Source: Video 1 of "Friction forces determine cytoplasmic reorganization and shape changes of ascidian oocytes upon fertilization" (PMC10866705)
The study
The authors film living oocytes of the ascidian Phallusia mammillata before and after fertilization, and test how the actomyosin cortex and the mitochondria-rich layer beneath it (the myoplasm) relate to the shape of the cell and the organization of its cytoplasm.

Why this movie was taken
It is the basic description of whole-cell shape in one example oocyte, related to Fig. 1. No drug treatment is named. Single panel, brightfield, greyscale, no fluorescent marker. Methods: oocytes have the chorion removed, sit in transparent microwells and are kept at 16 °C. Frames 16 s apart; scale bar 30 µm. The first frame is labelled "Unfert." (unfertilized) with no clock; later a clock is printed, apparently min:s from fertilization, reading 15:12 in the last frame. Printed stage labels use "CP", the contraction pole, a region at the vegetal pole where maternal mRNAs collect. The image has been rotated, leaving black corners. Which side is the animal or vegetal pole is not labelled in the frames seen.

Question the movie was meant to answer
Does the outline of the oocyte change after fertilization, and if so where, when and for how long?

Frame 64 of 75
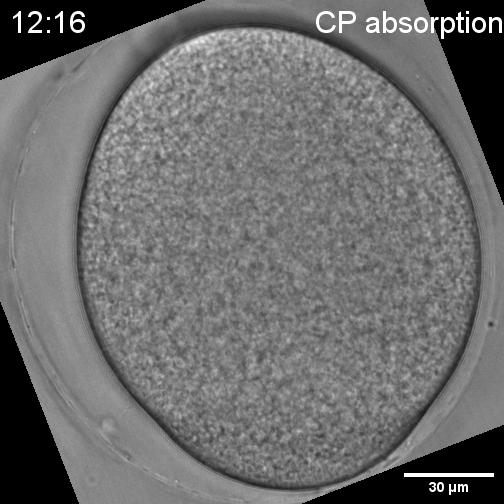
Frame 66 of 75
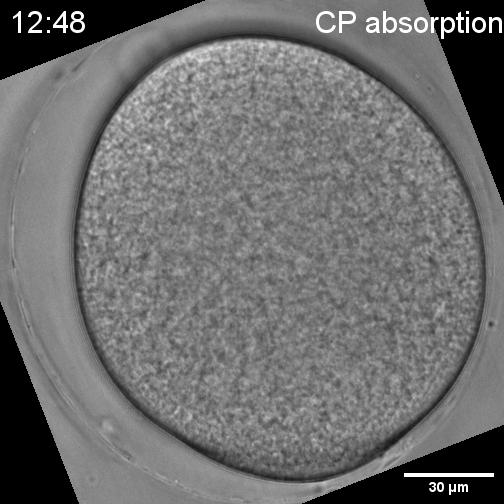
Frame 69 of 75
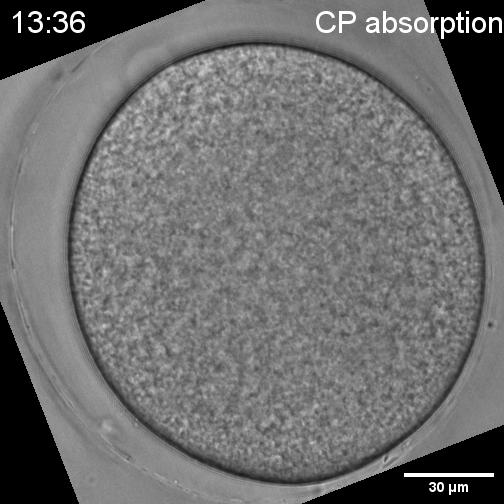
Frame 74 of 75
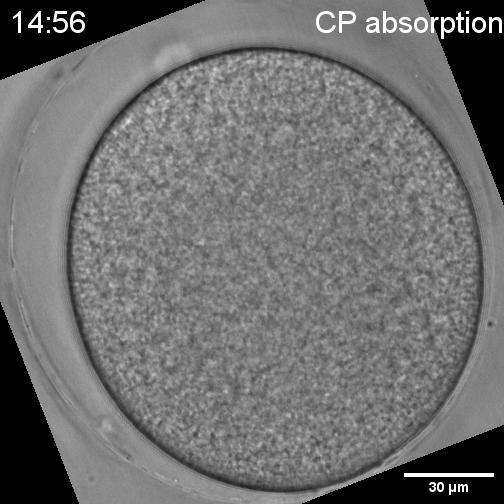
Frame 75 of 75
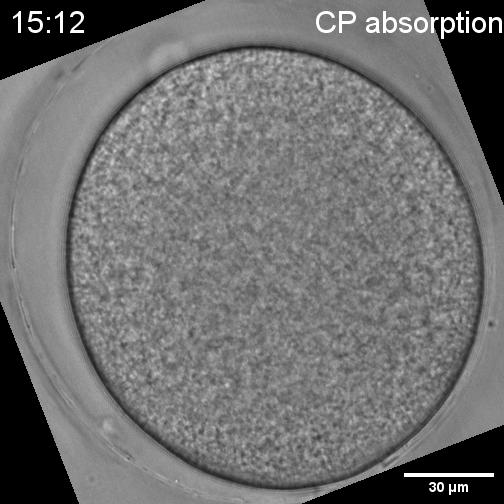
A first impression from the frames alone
Contraction seems to become repetitive, with a shorter interval, after the probable first polar body. Seen: animalward axial streams begin near 00:16, again near 11:28 and again in the last interval at 15:12, with vegetalward return flow between them. The gap falls from about 11 min to under 4 min, and the outline response shrinks each time. Established knowledge: activated ascidian eggs show repeated calcium waves during meiosis. Inference: the egg may switch after the first polar body from one large contraction to a pulsed regime of small cortical contractions that keep stirring the cytoplasm once the outline looks settled. The third event rests on one 16 s interval.

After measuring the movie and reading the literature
Fertilized sea-squirt egg contracts again after polar body
About eleven minutes after fertilization the contents of this sea-squirt egg surge toward the animal pole a second time, and a third surge is just starting when the film ends; whether this becomes a lasting rhythm, and whether calcium drives it, was not tested.

What cannot be settled comes first. The film ends one interval into the third event, and no opened movie records calcium after fertilization, so neither a lasting rhythm nor a calcium trigger was tested.

At fertilization a Phallusia egg contracts its cortex vegetally and its core cytoplasm is driven animalward. The first reader saw this twice more. I tracked cytoplasmic texture along the animal-vegetal axis and then subtracted lateral flow to cancel bodily motion. All three of three streams are there, two complete and one only as an onset. The second begins at 11:28-11:44, peaks near 4 µm per 16 s and is followed by almost two minutes of return flow. The third, from 14:56 to 15:12, is -6.6 px after subtraction; nine unfertilized intervals never exceed 1.5 px. A well speck and the focus are steady. The claim of a shrinking outline response fails, because the third event is cut off. The reader also left out a diverging flow around the polar body.

In the second event the vegetal pole retracts 5.7 µm and re-extends. Late vegetal actin return passes a noise test in two of three marked eggs: Video 3, with myosin rising too, and Video 7, which has two peaks, near 11:30 and at 13:20. Video 4 rises but fails the test. The best reading is a renewed vegetal cortical contraction, helped by elastic recoil. That the unmarked egg does the same is inference.

The pulsed regime is weaker. Two or more complete late events occur in one of four untreated eggs. Video 3 shows no second late rise by 14:08, and intervals differ between eggs. One nocodazole egg gives four pulses 64-80 s apart and one CaMypt egg two small ones; the DMSO egg cannot be scored, and the LatB egg has no sharp pulses but is not still. Microtubules thus look unnecessary in one egg, no more.

The source paper, the nearest I opened, already plots the second stream at 13 min (Extended Data Fig. 4), and its mean vegetal myoplasm signal rises at the end (Extended Data Fig. 7A). Its averaged shape and cortex plots show no distinct late contraction, which either means it is unsynchronized or that it is small. The passages I read do not describe one. Left as new are the onset of a third stream and the late actin return. Repetitive calcium waves in ascidian meiosis are the title of a 1995 paper I could not read, so this is at most a new case of a known kind.

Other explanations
1. Passive recoil as the contraction pole is absorbed: likely contributes; 20% as sole cause of stream 2. For: the stream accompanies shortening of an elongated egg. Against: actin and myosin rise together in Video 3, the pole overshoots and re-extends, stream 3 starts from a rounded egg. Decisive test (tension or ablation during stream 2) cannot be run.
2. Stage drift, rolling or focus at frame 75: 5%. Against: a check centre-minus-edge -6.6, a check speck and sharpness. Rolling in depth is not fully excluded.
3. Contraction tied to polar body extrusion: 15%. For: frames 52-56 coincide with the polar body. Against: pulses in 1 nocodazole egg in which I saw no polar body, a single egg.
4. Focus or bleaching behind the actin peaks: 10%. Against: ratio to lateral cortex, reversible, and cytoplasmic reference nearly flat. For: single focal plane movies of a moving egg.
5. Repetitive meiotic calcium waves as upstream trigger: plausible from established knowledge; compatible with the main explanation; untested here, so no count for or against.

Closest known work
Nearest opened: PMC10866705 (source). Same: stream 2 plotted at 13 mpf (Extended Data Fig. 4). Left as new: onset of a third stream at 15:12, and a late vegetal actin return in 2 of 3 marked eggs, not described in the parts read.
PMC8884010 (opened by keyword): ascidian ooplasmic segregation; first phase complete within 5 min, vegetal F-actin persists to at least 30 min in fixed eggs; no repeated contraction in the passages read.
PMC7760350 (opened by keyword): cites McDougall and Sardet 1995, 'Function and characteristics of repetitive calcium waves associated with meiosis'. That paper was not accessible; it may already describe the contractions. Lead only.
PMC3334266 (search abstract, not opened): cytoplasmic movements coincide with calcium oscillations in human oocytes; same kind of coupling, calcium measured there and not here.
PMC8718802 and PMC4227238: search results only, not opened.

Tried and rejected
First contour collapsed inward at frames 14-19, replaced (still fails at 18, 19, 63). Lower-edge pole position near the black corner not used. First vegetal-intensity mask included labels and edges, replaced by rim profiles, whose animal values and radii are unreliable. Video 4 late rise, counted in my first version, is withdrawn after the noise test. A third small Video 7 peak (frame 62, prominence 0.06) is treated as a shoulder of the 13:20 peak, not counted. DMSO displacements reversing about every 4 frames mostly cancel once edge flow is subtracted, so they are largely bodily motion; not counted. LatB is not a perfectly still control. Nocodazole pole direction not assigned because label and bulge positions disagree (Extended Data Fig. 1A). Left-edge background patch returned exactly zero and is uninformative.

